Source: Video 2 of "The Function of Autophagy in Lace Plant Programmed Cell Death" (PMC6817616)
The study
The lace plant (Aponogeton madagascariensis) forms holes in its leaves by developmental programmed cell death (PCD) in areoles, the spaces between veins. The authors use drugs, live imaging, immunostaining and electron microscopy to ask what autophagy does in this process.

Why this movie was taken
It is the cell death assay. Detached window stage leaves, kept 16 h in distilled water, were mounted in treatment and filmed continuously by light microscopy with a colour camera. Four labelled panels: control (DMSO, top left), 5 µM rapamycin (promotes autophagy, top right), 1 µM concanamycin A (blocks breakdown of autophagic cargo, bottom left; label spelled "Concamaycin"), 5 µM wortmannin (blocks autophagosome formation, bottom right). Colours are natural pigments: anthocyanin marks non-PCD cells, green chlorophyll without anthocyanin early-PCD cells, near absence of pigment late-PCD cells. Dead cells were scored by collapsed plasma membranes; selected areoles began with one to three. Printed clocks (h;min;s;frame) run to about 6 h above and 3 h below, although the caption says 4 h below; the two rows run at different speeds. Scale bar 100 µm.

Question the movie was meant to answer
Do cells within the areole die during filming, where and how fast, and does this differ between treatments?

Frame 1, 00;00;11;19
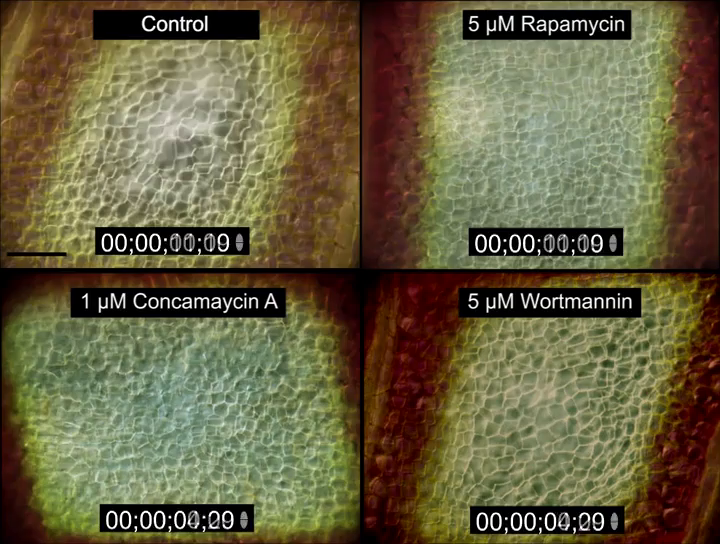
Each panel shows one lace plant areole, a patch of leaf between veins where development is removing cells to make a hole. Death normally spreads from the centre outward and stops a few cells short of the veins. In earlier work on this plant, dying cells lost anthocyanin, then chlorophyll, and the vacuole membrane ruptured before the plasma membrane collapsed. Autophagy carries cytoplasm to the vacuole for breakdown, so it could help cells survive or help kill them. Rapamycin promotes it by inhibiting TOR, wortmannin blocks autophagosome formation through PI3-kinase, and concanamycin A stops cargo breakdown by inhibiting the vacuolar proton pump.

Seconds into filming, all four areoles already carry this gradient: anthocyanin-rich cells persist beside the veins, a chlorophyll-bearing band lies inside them, and the central cells have lost most pigment. The tissue is still a continuous sheet of walled cells with no hole, and I cannot confidently pick out the one to three dead cells expected at the start. The control's centre is palest and its border has less anthocyanin, perhaps because that leaf is further along or naturally less pigmented. The darker cells to one side of the wortmannin areole may simply retain more chlorophyll. Each areole is therefore best judged against its own start.

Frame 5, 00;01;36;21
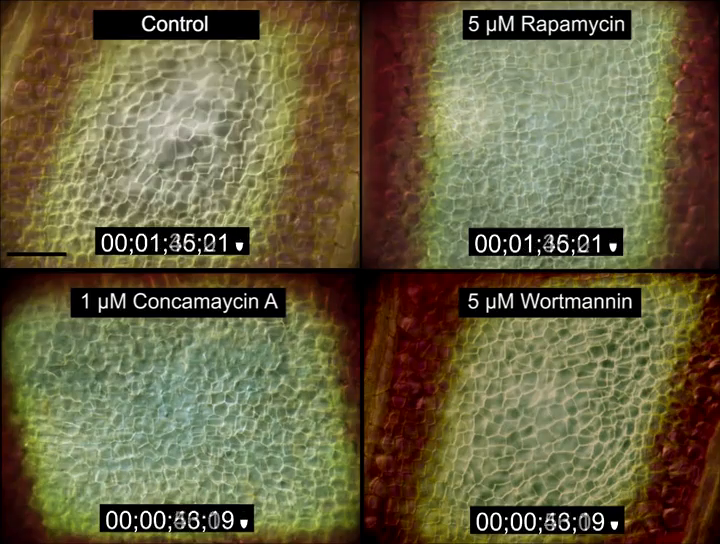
No cell visibly dies in any areole over this interval, about a minute and a half in the control and rapamycin leaves and under a minute in the other two. The cells keep their outlines, and the anthocyanin and chlorophyll zones stay in place. In the control's palest centre, a few cell outlines look softer and their shading shifts slightly, but no protoplast clearly pulls away from its wall, so a small change in focus or tissue height explains this better than membrane collapse.

That stillness fits the biology: dismantling pigment and chloroplasts is slow, and even the faster final step, vacuole rupture followed by plasma membrane collapse, need not fall within so short a window. None of the drugs causes immediate, widespread collapse, which argues against abrupt poisoning but says nothing yet about autophagy. Because the upper leaves have aged roughly twice as long as the lower ones, death rates must be compared by each panel's own clock.

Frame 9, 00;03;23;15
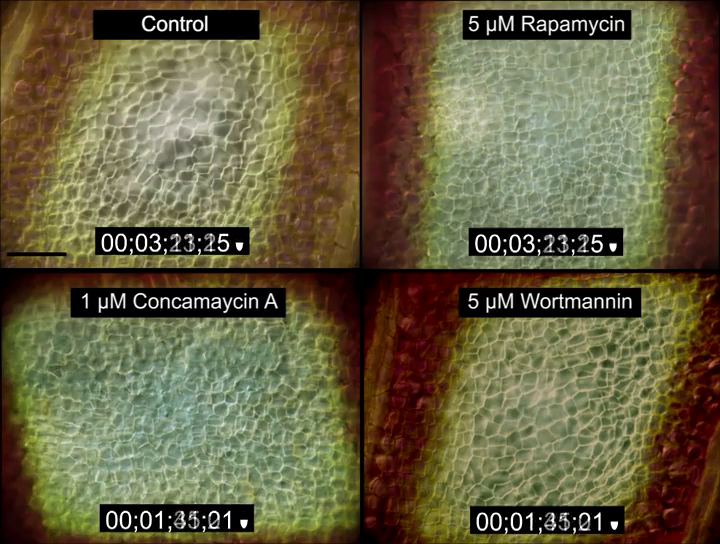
One late-PCD cell under concanamycin A may be failing, while the rest of the tissue holds. In that areole's pale centre, the relief inside a single cell changes abruptly, within about 25 seconds, and stays changed while its neighbours do not move. A sudden, lasting step confined to one cell is what loss of turgor would produce, but no protoplast is seen pulling away from its wall, so this is only a candidate death. Elsewhere neither the anthocyanin border nor the chlorophyll band retreats over nearly two more minutes in the control and rapamycin leaves, and roughly one in the other two. A small cluster of darker cells in the control's centre keeps its position and neighbours, so if it includes cells already dead at the start, death has not visibly spread from them.

Most late-PCD cells can therefore sit almost without pigment yet intact for at least minutes. Vacuole breakdown could be advancing inside them, but this view does not resolve it. One possible death cannot rank the drugs, and the calm elsewhere does not show that any of them protects cells.

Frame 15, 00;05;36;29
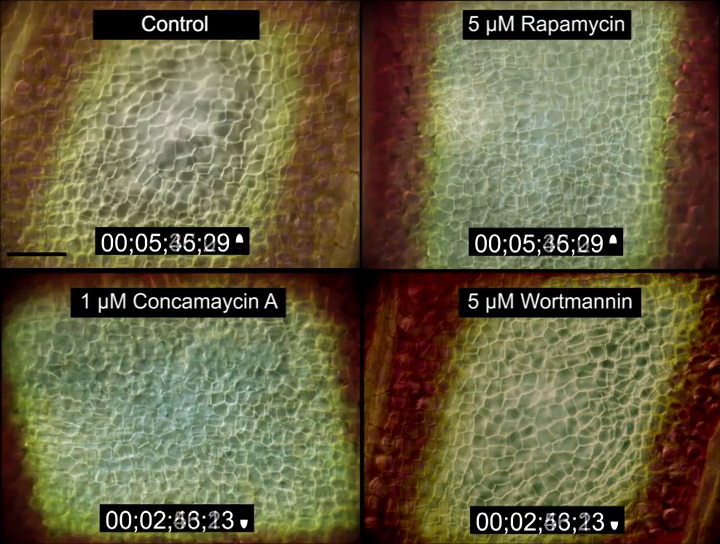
A second abrupt change appears under concanamycin A while the other three areoles hold steady. In a small group of adjoining cells to one side of that areole's palest centre, a wall shifts and the shading of the cells beside it changes within about 25 seconds, and the new arrangement persists. Neighbours that lose or redistribute pressure would let a shared wall jump like this, so one of these cells may have lost turgor, although no membrane collapse is resolved. Over a little more than two minutes in the control and rapamycin leaves, or about one minute under wortmannin, no protoplast clearly pulls away from its wall. In the control's pale centre, the same cells keep the same neighbours and the darker cluster neither grows nor shrinks.

Most late-PCD cells probably still hold enough turgor to fill their walls, which would mean their plasma membranes remain intact. Concanamycin A has caused no general loss of cell shape, so if it has already blocked the vacuolar proton pump, any damage so far is confined to scattered cells. The anthocyanin-rich cells near the veins show no pigment loss under any treatment. A few minutes is still too short to separate the drugs, since the whole dismantling programme in this plant takes many hours.

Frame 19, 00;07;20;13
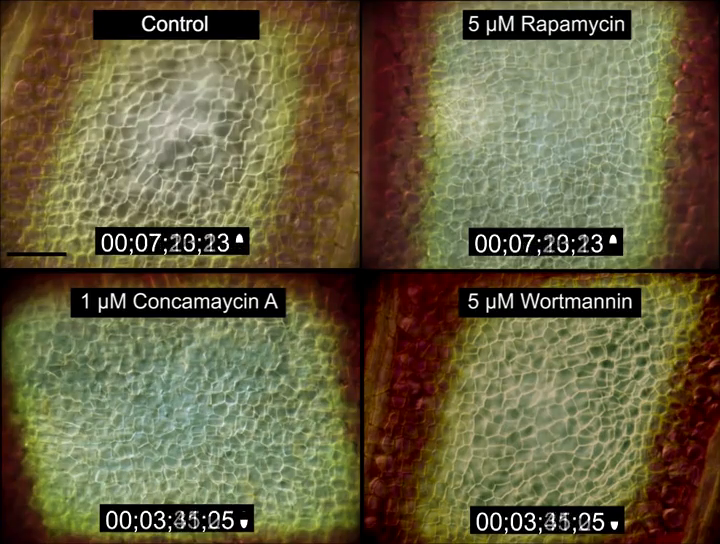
The four areoles have not visibly changed: no protoplast clearly collapses over about another minute and three quarters in the control and rapamycin leaves, or roughly 50 seconds in the other two. In the control's pale centre the darker cluster keeps its cells and outlines, and the darker cells to one side of the wortmannin areole neither pale nor shrink.

The border between anthocyanin-rich cells and the chlorophyll-bearing band also stays in place. In the three drug-treated leaves it is only a few cells wide, so neighbouring cells have very different fates. That pattern was already there at the start of filming, so it cannot be credited to the drugs. Rapamycin and wortmannin, expected to push autophagy in opposite directions, still look alike in having no visible deaths. Either autophagy has not yet changed much, or its effects take longer to reach the plasma membrane.

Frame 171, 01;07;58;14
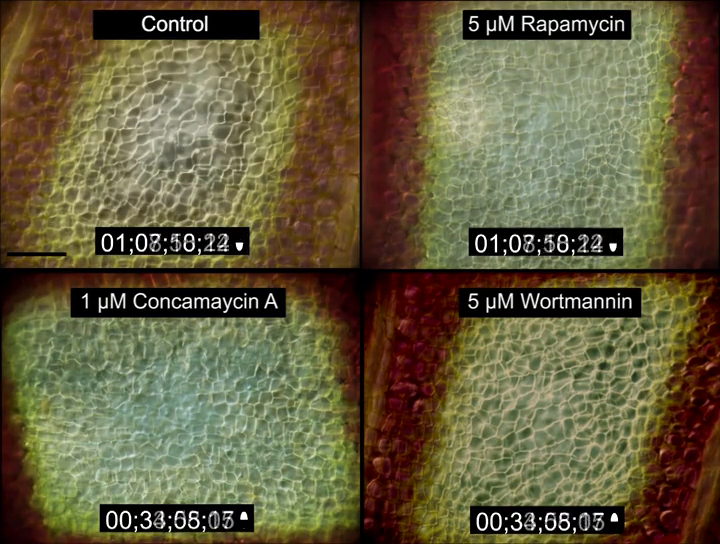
Cells in the control's late-PCD centre are probably beginning to die one at a time, without any sweeping wave. Over about an hour, the dark cluster there loses its internal walls piece by piece, its largest cell appears to shrink, and small bright points appear at its margins. These are abrupt, cell-sized steps scattered through the hour, and they hold afterwards, so they are not flicker. A few protoplasts may have collapsed, but I cannot count deaths confidently.

Under concanamycin A, over 31 minutes, the central patch gradually loses sharpness while the cells around it stay crisp. Tissue that has lost turgor would sag out of the focal plane in this way, so a slackening centre is likely. At the patch margin one cell also abruptly loses its remaining tint. The wortmannin cells now show darker interiors against brighter walls, but that contrast appeared everywhere at once about 21 minutes in, so it is a refocus rather than protoplast shrinkage; their pigment-poor zone has widened only slightly. The rapamycin cells largely keep their network.

The anthocyanin borders hold in all four leaves, so the cells beside the veins remain spared. The lower leaves have had only half as long, so no drug ranking is justified yet.

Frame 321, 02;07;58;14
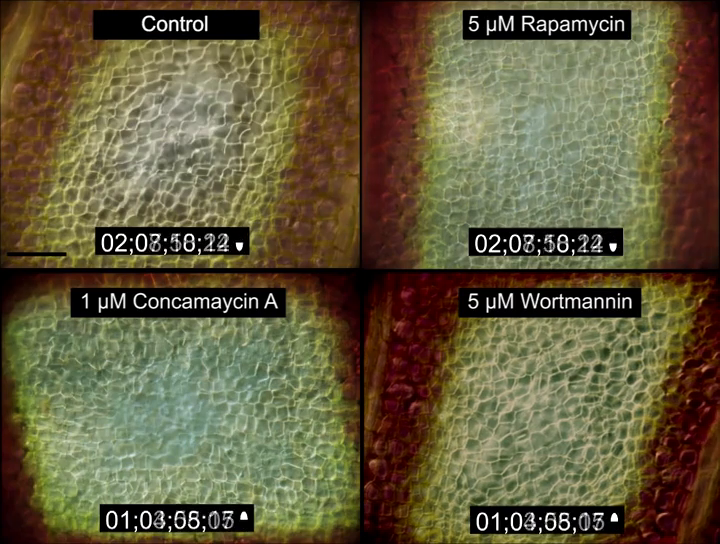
Late-PCD cells under wortmannin have begun to fail individually. About 55 minutes into that leaf's filming, a plump cell near the centre creases within roughly two minutes and stays creased, which is what a protoplast that no longer pushes against its wall would allow. Several cells in the darker group to one side crease in the same abrupt way over the following minutes, one cell changing while its neighbours do not, so focus cannot explain it. The pigment-poor zone has widened by about a sixth, so residual chlorophyll is fading at its margin too.

The concanamycin A centre keeps losing sharpness, and the blurred patch now has a clear edge against cells that remain crisp, as if a slack area were sagging below the intact sheet. After another hour, the control's pigment-poor patch has grown by about 40%, with more abrupt cell-sized changes than before, so death is probably spreading outward there without any drug. Rapamycin cells largely keep their network.

Anthocyanin-rich borders persist in all four leaves, so damage is confined to cells at or near late PCD. Wortmannin's faster change is suggestive, but one areole cannot show that blocking autophagy hastens death.

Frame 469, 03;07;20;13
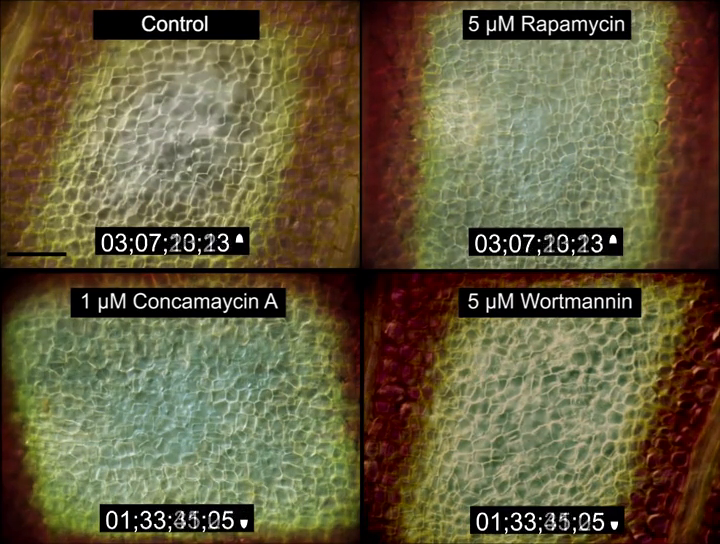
Under wortmannin, death is probably sweeping outward through the darker cells to one side of the areole. Over about 29 minutes these cells lose their dark, rounded look one after another, most between about 1 h 16 min and 1 h 28 min on that leaf's clock. Each changes abruptly and leaves creased, pale walls. The pigment-poor zone widens by about a third, chiefly in this direction, so residual chlorophyll disappears as wall support fails. The leaf has slid sideways as a whole, but the changes follow individual cells across the shift.

The concanamycin A patch comes back into focus partway through, and its walls are crumpled rather than gone, which supports the idea that this tissue had gone slack and sagged. Over 59 minutes, the control's pigment-poor patch grows by roughly another quarter. Under rapamycin, a small streak of creased, pigment-poor cells with bright specks is appearing at the centre, while the cells around it keep their outlines.

Failure without working autophagy would fit a survival role, but wortmannin also inhibits other PI3-kinase-dependent membrane traffic, the control is losing cells too, and these areoles may have started at different stages. Anthocyanin-rich cells beside the veins remain spared in all four leaves.

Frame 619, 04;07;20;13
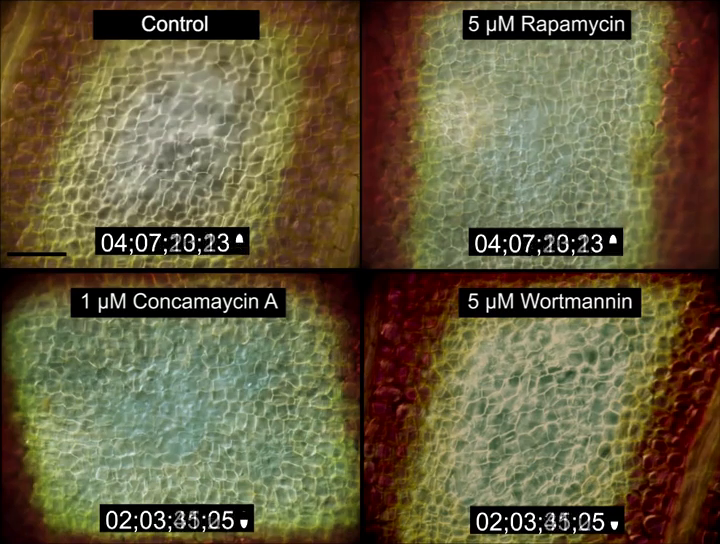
Under wortmannin, the spread of suspected collapse has reached its limit and stopped where chlorophyll-bearing cells begin. The creased area fills nearly the whole pale zone by about 1 h 50 min on that leaf's clock, after which its edge no longer advances and abrupt single-cell changes become rare. Inside the edge the cells go on losing their faint tint, while cells in the chlorophyll band keep plump polygonal outlines, so the two zones meet at a sharper boundary. The distance between the anthocyanin borders stays the same to within about 1%, so slack late-PCD tissue has not drawn the areole inward.

The concanamycin A centre sags gradually out of focus again, and its pigment-poor area is somewhat larger. Over an hour, the control's pigment-poor patch also grows a little and becomes better outlined, with fewer abrupt changes than earlier. The specked, creased patch under rapamycin is larger but still surrounded by cells with intact outlines. Change in the control and rapamycin leaves argues against crediting collapse to blocked autophagy alone. Anthocyanin-rich borders remain intact in all four leaves.

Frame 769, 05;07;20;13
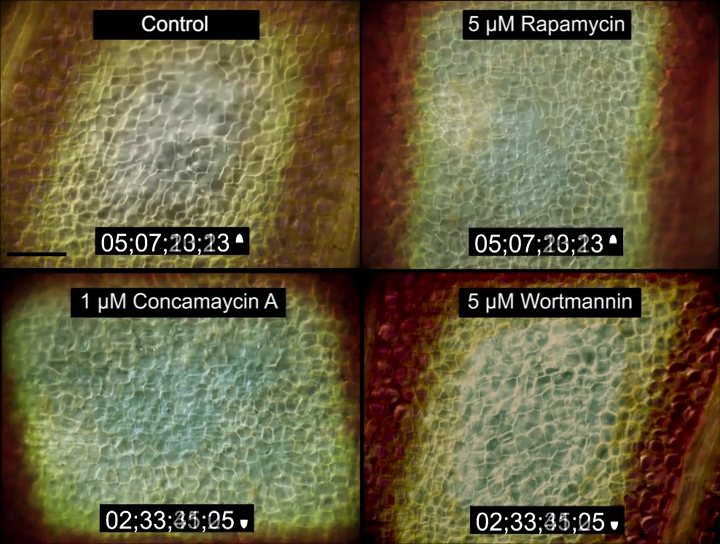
Under rapamycin, a patch of central cells has sunk relative to its neighbours, so this areole is not free of damage. For about four minutes, from 4 h 36 min on that leaf's clock, the focal plane sits on the outer cells. A patch roughly 160 µm across then drops out of focus together, with a distinct edge on one side against sharply outlined cells. Once the centre is back in focus, its walls look creased and specked. Loss of turgor in late-PCD cells would explain the sinking, though some natural curvature of the leaf may contribute.

The concanamycin A centre also looks more wrinkled, but mainly because it comes back into focus at about 2 h 21 min; its pigment-poor area has grown only modestly. That drug's inhibition of the vacuolar proton pump could weaken turgor directly, so slackening there is not specific evidence about autophagy. Under wortmannin, the suspected collapse has run its course: the edge against the chlorophyll-bearing cells has barely moved, as if cells there have not yet reached the stage that fails. A few darker, rounded cells near that edge may still be intact.

Over an hour, the control's pigment-poor patch continues to creep outward. Anthocyanin-rich borders survive in all four leaves.

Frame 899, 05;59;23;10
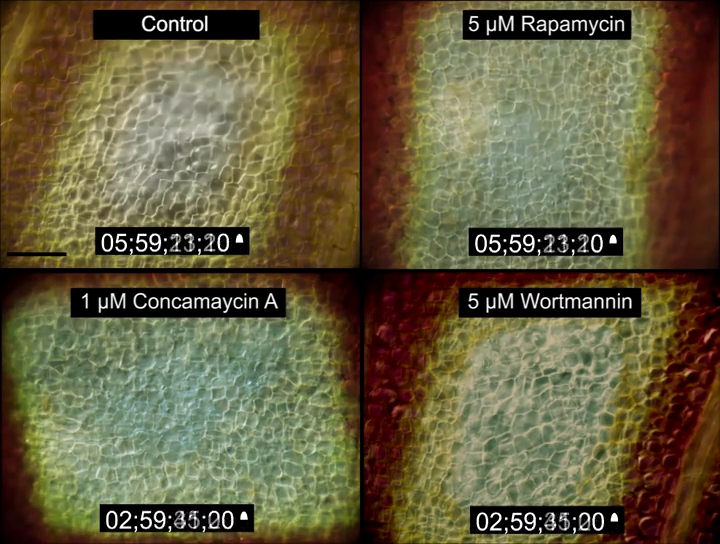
The suspected collapse has nearly levelled off. Under wortmannin, the late-PCD zone stays creased over these 26 minutes and its border with the plump, chlorophyll-bearing cells does not advance. Cells outside the border probably keep their turgor because they have not reached the stage that fails, so if the drug acts here it hastens the end of a programme already under way rather than killing indiscriminately. A few darker cells near the edge persist.

The concanamycin A centre remains wrinkled with little clear spread. Over 52 minutes, the control's pigment-poor patch stops growing, although a bright point appears abruptly in one cell near its edge at about 5 h 45 min, perhaps another late death. The creased rapamycin centre barely spreads and is still ringed by cells with intact outlines.

By the end, every areole has a creased, pigment-poor centre. Wortmannin's zone spread fastest and fills its whole pale area within half the filming time; rapamycin's appeared last. That order fits autophagy helping late-PCD cells survive longer, while concanamycin A and the control cannot be separated. One areole each, uncountable deaths, unequal starting stages and the inhibitors' other targets keep it suggestive. No hole has opened, and anthocyanin-rich cells beside the veins are spared throughout.

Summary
Each lace plant areole holds cells at successive PCD stages: anthocyanin-rich survivors beside the veins, chlorophyll-bearing early-PCD cells inside them, and nearly unpigmented late-PCD cells at the centre. Turgor presses each protoplast against its wall, so creased or sagging tissue is a plausible but indirect sign of plasma membrane failure. In earlier work on this plant, vacuole rupture led to plasma membrane collapse in about 20 minutes, at the end of roughly 48 hours of dismantling (PMC3466136).

In the first seven minutes only two abrupt, cell-sized changes appeared, both under concanamycin A. In the control, cells of the central cluster changed one by one in the first hour, and the pigment-poor patch about doubled between 30 min and 5 h. Under wortmannin (lower clock), single cells creased from about 55 min. The pigment-poor zone widened from about 160 to 270 µm, if the scale bar applies to every panel, and stopped at the chlorophyll-bearing cells by about 1 h 50 min. The concanamycin A centre sagged out of focus, was refocused, and proved crumpled. Rapamycin cells looked least changed until about 2.5–3 h, after which a creased central patch appeared; by 4 h 37 min it lay at a different height from its neighbours. No hole opened, and anthocyanin-bearing border cells persisted in every leaf.

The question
The movie answers this partly. Cells probably die during filming in all four areoles, among the late-PCD cells and outward from them. The strongest evidence is wortmannin: plump cells crease abruptly, one at a time, mostly between about 40 min and 2 h, and the affected zone ends at a sharp edge. Its spread was fastest, and rapamycin's began latest. Concanamycin A and the control grew at similar rates and cannot be separated. This order fits autophagy prolonging late-PCD survival. In a separate study, week-long rapamycin gave fewer perforations and wortmannin more, with no change under concanamycin A (PMC9934333). I could not resolve plasma membranes, so I have no death rates, and one areole each, at unequal starting stages, cannot establish a drug effect.

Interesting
1. Under wortmannin, the collapse front advances for about an hour and then halts at the chlorophyll-bearing cells, although the drug is still present. A cell may need to reach a certain PCD stage before the drug can trigger failure. The areole does not contract: the distance between its anthocyanin borders stays constant, and the border shift in the kymograph is the whole leaf sliding. Confidence is high for the halt and low for the cause. Vital dyes with chlorophyll fluorescence, filmed for longer, would show whether the front later advances.

2. Under concanamycin A and rapamycin, the central patch leaves the focal plane while its neighbours stay sharp, so tissue height may report lost turgor before any hole opens. Confidence is moderate, because leaf curvature could contribute. Repeated depth stacks with a membrane-integrity dye would test whether sunken cells are dead.

3. Under rapamycin, the anthocyanin border turns browner: its blue signal falls by about a third, against about a sixth in the control from 30 min onward, while its red signal hardly changes. Anthocyanin absorbs green light, yet the green signal falls too, so this does not look like pigment loss, although a week of rapamycin did lower anthocyanin in window leaves (PMC9934333). Altered vacuolar pH, browning or defocus could explain it. Confidence is low. Absorbance measurements in refocused, replicate leaves would separate these.

